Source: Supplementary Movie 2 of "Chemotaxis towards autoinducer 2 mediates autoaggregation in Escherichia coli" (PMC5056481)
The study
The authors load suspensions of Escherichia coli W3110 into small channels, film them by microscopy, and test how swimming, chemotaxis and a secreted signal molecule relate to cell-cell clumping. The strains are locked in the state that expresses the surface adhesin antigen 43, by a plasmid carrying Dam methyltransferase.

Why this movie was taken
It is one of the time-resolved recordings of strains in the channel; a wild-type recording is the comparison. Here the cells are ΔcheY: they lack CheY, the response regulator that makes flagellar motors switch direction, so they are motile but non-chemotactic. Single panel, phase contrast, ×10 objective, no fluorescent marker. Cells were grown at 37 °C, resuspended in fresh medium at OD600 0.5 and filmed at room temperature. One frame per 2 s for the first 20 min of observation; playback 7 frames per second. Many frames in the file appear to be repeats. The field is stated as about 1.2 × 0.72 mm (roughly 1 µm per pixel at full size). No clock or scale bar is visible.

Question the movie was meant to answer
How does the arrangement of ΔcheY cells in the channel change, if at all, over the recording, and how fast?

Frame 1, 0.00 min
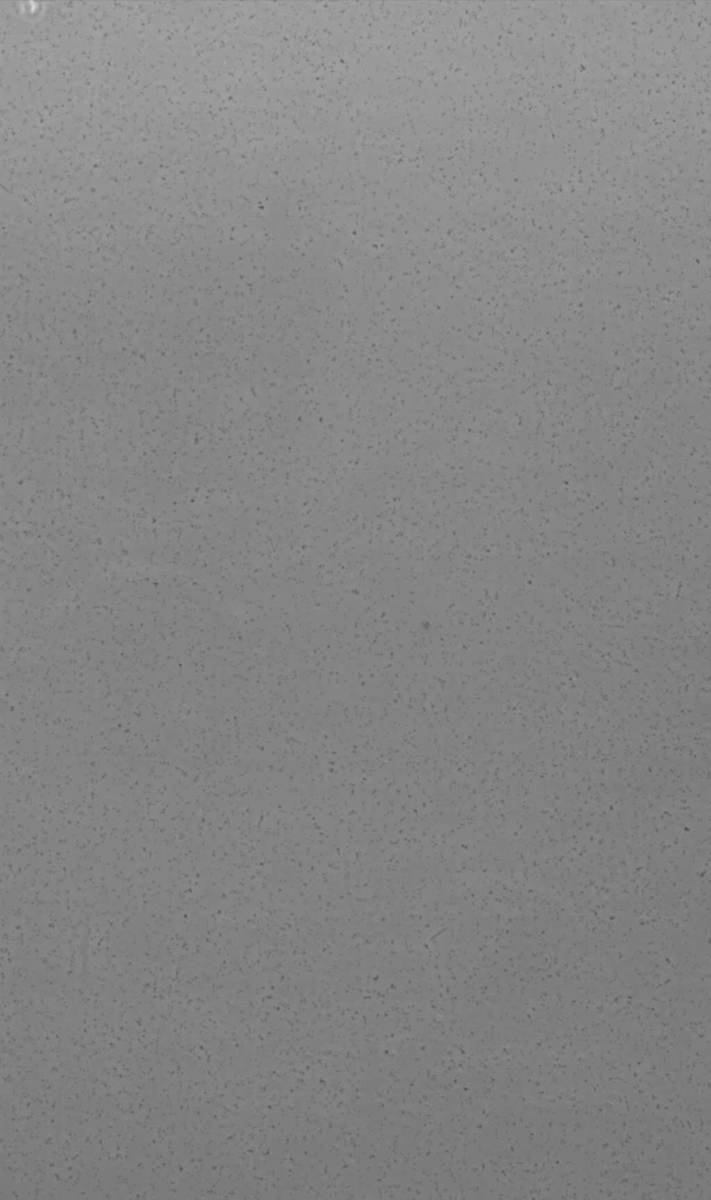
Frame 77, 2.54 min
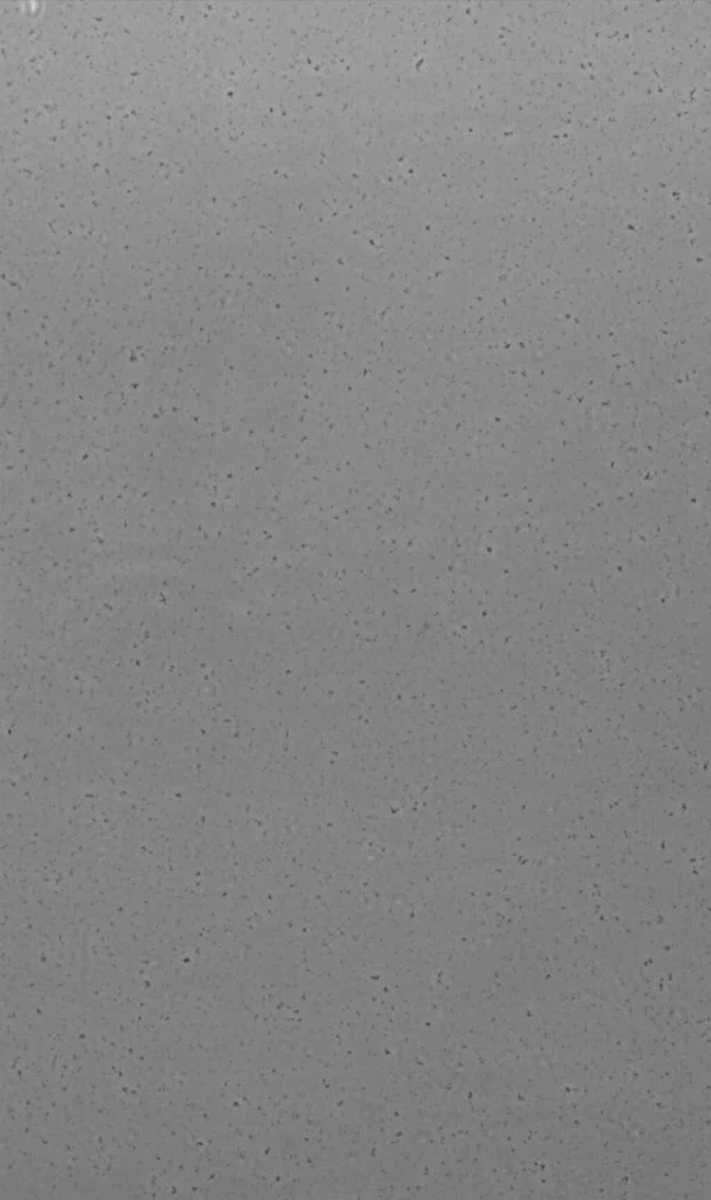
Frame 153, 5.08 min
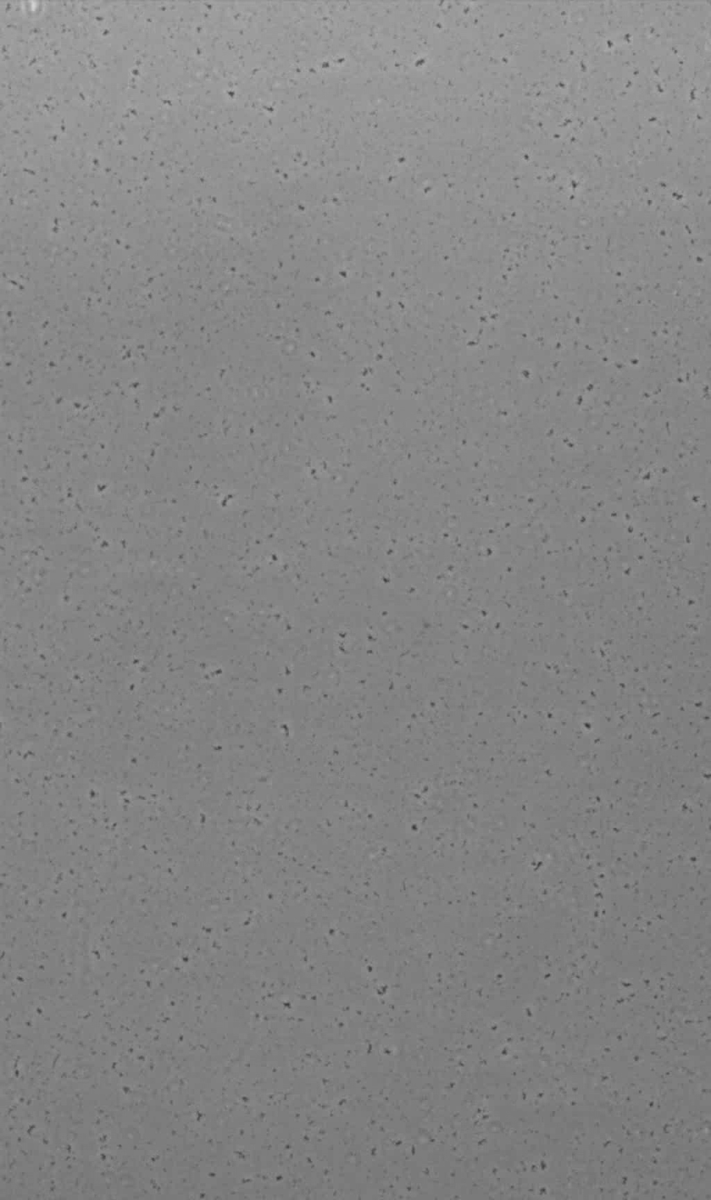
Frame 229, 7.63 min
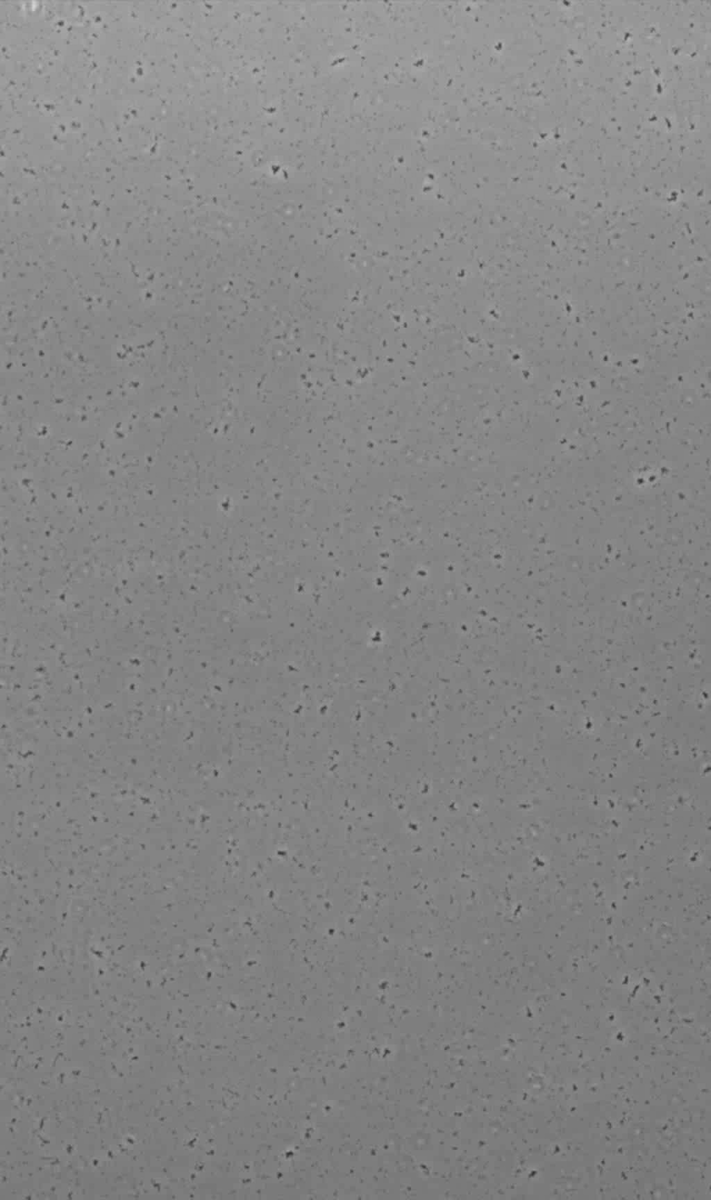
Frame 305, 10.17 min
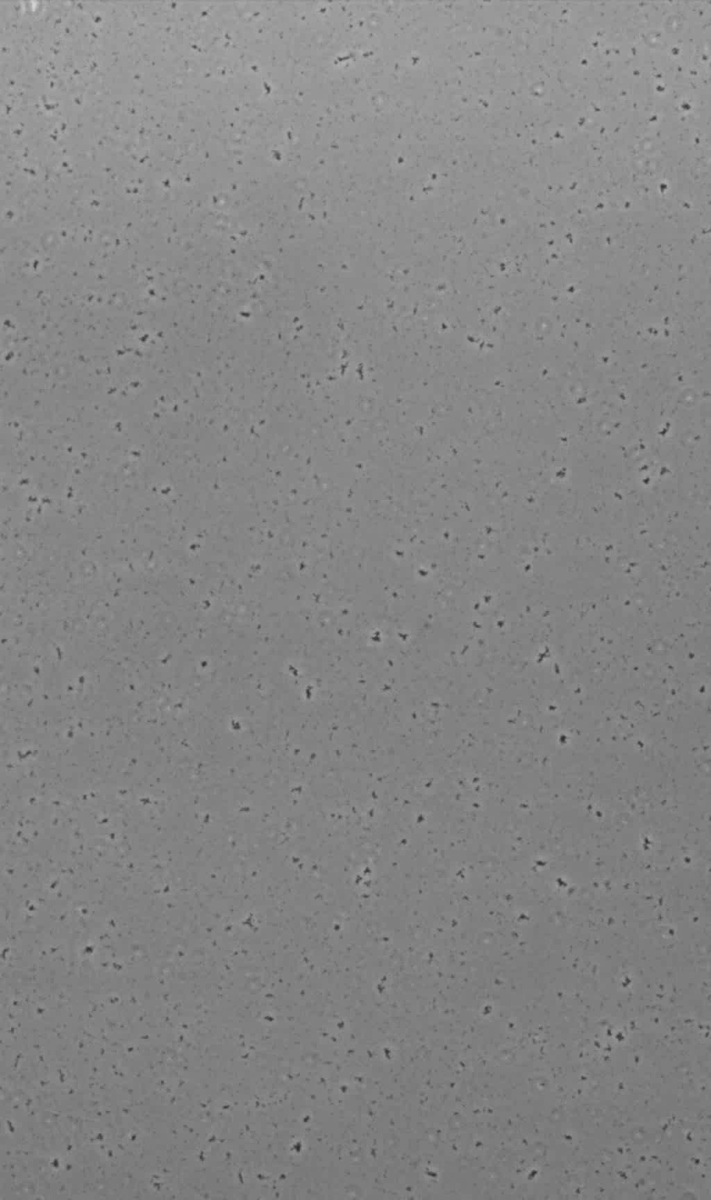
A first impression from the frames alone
Too many single cells remain for the amount of clump growth. The earlier measurements give a roughly four-fold rise in area-weighted mean clump size, close to linear after 5 min, while detectable single-cell-sized bodies fall by only about a quarter after 2.5 min. In the simplest random-sticking model (Smoluchowski, constant rate, everything adhesive), weighted mean size does rise linearly, so the steady growth needs no special explanation. The same model predicts that a four-fold rise leaves only about 15% of singles, and that the doubling after 5 min alone leaves well under half. The surplus is therefore the unexplained part. It could come from a weakly adhesive or non-motile subpopulation, release of cells by breaking clumps, resupply from other depths, or a preference for clump-clump over single-cell capture. Area is only a rough proxy for cell number, and the number of singles depends on the detection threshold.

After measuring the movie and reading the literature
More single cells remain than permanent sticking allows
As clumps of swimming E. coli grow, roughly two to three times more tiny single-cell-sized bodies stay visible than if every cell stuck at random and for good, in both the mutant and the wild-type movie, which fits the paper's own statement that cells keep leaving and joining clumps.

What could not be tested comes first. No movie shows Ag43 on single cells, depth, or raw frames, and I did not track cells leaving clumps. The cause of the surplus is therefore inferred.

The first reader said that too many single cells remain for the amount of clump growth. The numbers were paired wrongly: the four-fold size rise spans the whole movie, in which small bodies fall by 60%, whereas the quarter loss belongs to frames 75-600, when size only doubles. With matched windows, 76% remain against 28-34% expected from random permanent sticking.

Is that excess cellular? The recording gives cause for doubt. Compression erases over a third of small bodies in 10 s, at a strict threshold small bodies first increase, and detected darkness triples. I therefore rendered the ideal population and counted it with the same code. A first, uncalibrated version produced as large a surplus by itself at threshold 8, which suggested an artefact. That conclusion did not survive. With brightness and density fitted to frame 1, the null falls short: at similar clump size the movie has about 2.1-2.4 times more small bodies at 3 of 4 thresholds, and about 2.2-3 times with compression added. At the strictest threshold there is no excess, though clump size was not matched. The null uses one collision law, one clump shape and an assumed depth.

The wild-type movie, the only other one long enough, shows a surplus too (1 of 1), so it is not special to cells without CheY.

Simulated exchange of cells moves the counts towards the data, and a 30% inert fraction comes closest of the settings tried. These cannot be told apart here. About a fifth of small bodies have a match in place 30 s away, partly ghosts, so most are not stuck.

The source paper already offers the ordinary answer. Fig. 3a puts about 24% of deltacheY cells in aggregates at 20 min, and Fig. 3c shows small bodies almost unchanged while the tail grows. The text and Fig. 7 legend say that Ag43 binding is weak, that cells leave and join, and that swimming singles remain at equilibrium with clumps. Supplementary Fig. 7 shows wild-type aggregates losing size. It found no dispersal of deltacheY aggregates in 5 h, which neither proves nor excludes exchange. The paper's fractions, fitted with the constant-rate law, imply a milder loss of singles.

Conclusion: a surplus is likely real but uncertain in size, is shared by both strains, and is covered qualitatively by the paper. What is left as new is a rough factor and an untested inert-cell alternative.

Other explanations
1. Detection, codec or model mis-specification, about 20%. For: codec erasure, small clumps counted as singles, no excess at threshold 12, one assumed clump geometry and channel depth, and a constant rate that real swimmers need not obey. Against: excess persists at 3 of 4 thresholds after fitting and compression.
2. Inert or weakly adhesive subpopulation, about 15%. For: 30% inert cells gives 2724/1763/1076/608 at thresholds 4/6/8/12 against 2471/1894/1335/695, the closest of the settings tried. 15% is too few. Against: adhesion untested; only 19% of small bodies in the last frame have a match within 1.5 px 30 s away (2% by chance), 22% in wild type, and ghosts inflate this, so most are not stuck.
3. Resupply from other depths or clumps settling into focus, about 10%. Clumps near focus at tau 2.5 gave 1221/1368/1378, only part of the excess at low thresholds, with smaller clumps. No z-stack exists.
4. Size-dependent collision rates or clump-clump preference, about 5%; not simulated.

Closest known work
PMC5056481 (source, opened): nearest. Same strains and movies; large single fraction and reversible exchange stated. Left as new: only a rough factor, about 2-3 fold over an irreversible constant-rate null.
PMC4565587 (opened at keyword passages): N. gonorrhoeae clustering model with an immobile fraction of up to about 60% of cells; same idea as the inert-cell rival, but pili, surface, hours.
PMC5814572 (opened at keyword passages): aggregation-fragmentation by single-particle exchange in active Janus colloids; same mechanism, non-living and steady state.
PMC8632791 (opened at keyword passages): review of AI-2 chemotaxis and autoaggregation; no such kinetic test in passages seen.
PMC11187914 (not opened, abstract only): switchable adhesins and adhesion dynamics.

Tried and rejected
Pure detection artefact: proposed first from an uncalibrated null, weakened by the fitted and compressed nulls; the fit's runner-up (error 0.175) also left an excess. A deltacheY-specific cause: rejected, wild type shows it. Exact repeated frames: none. Bright-polarity noise floor: phase halos make it unusable. First per-frame count gave no output. Not run because data are lacking: z-stacks, Ag43 staining, reloading of singles. Not done: tracking of release events, since swimmers move far in 2 s and the codec leaves ghosts.

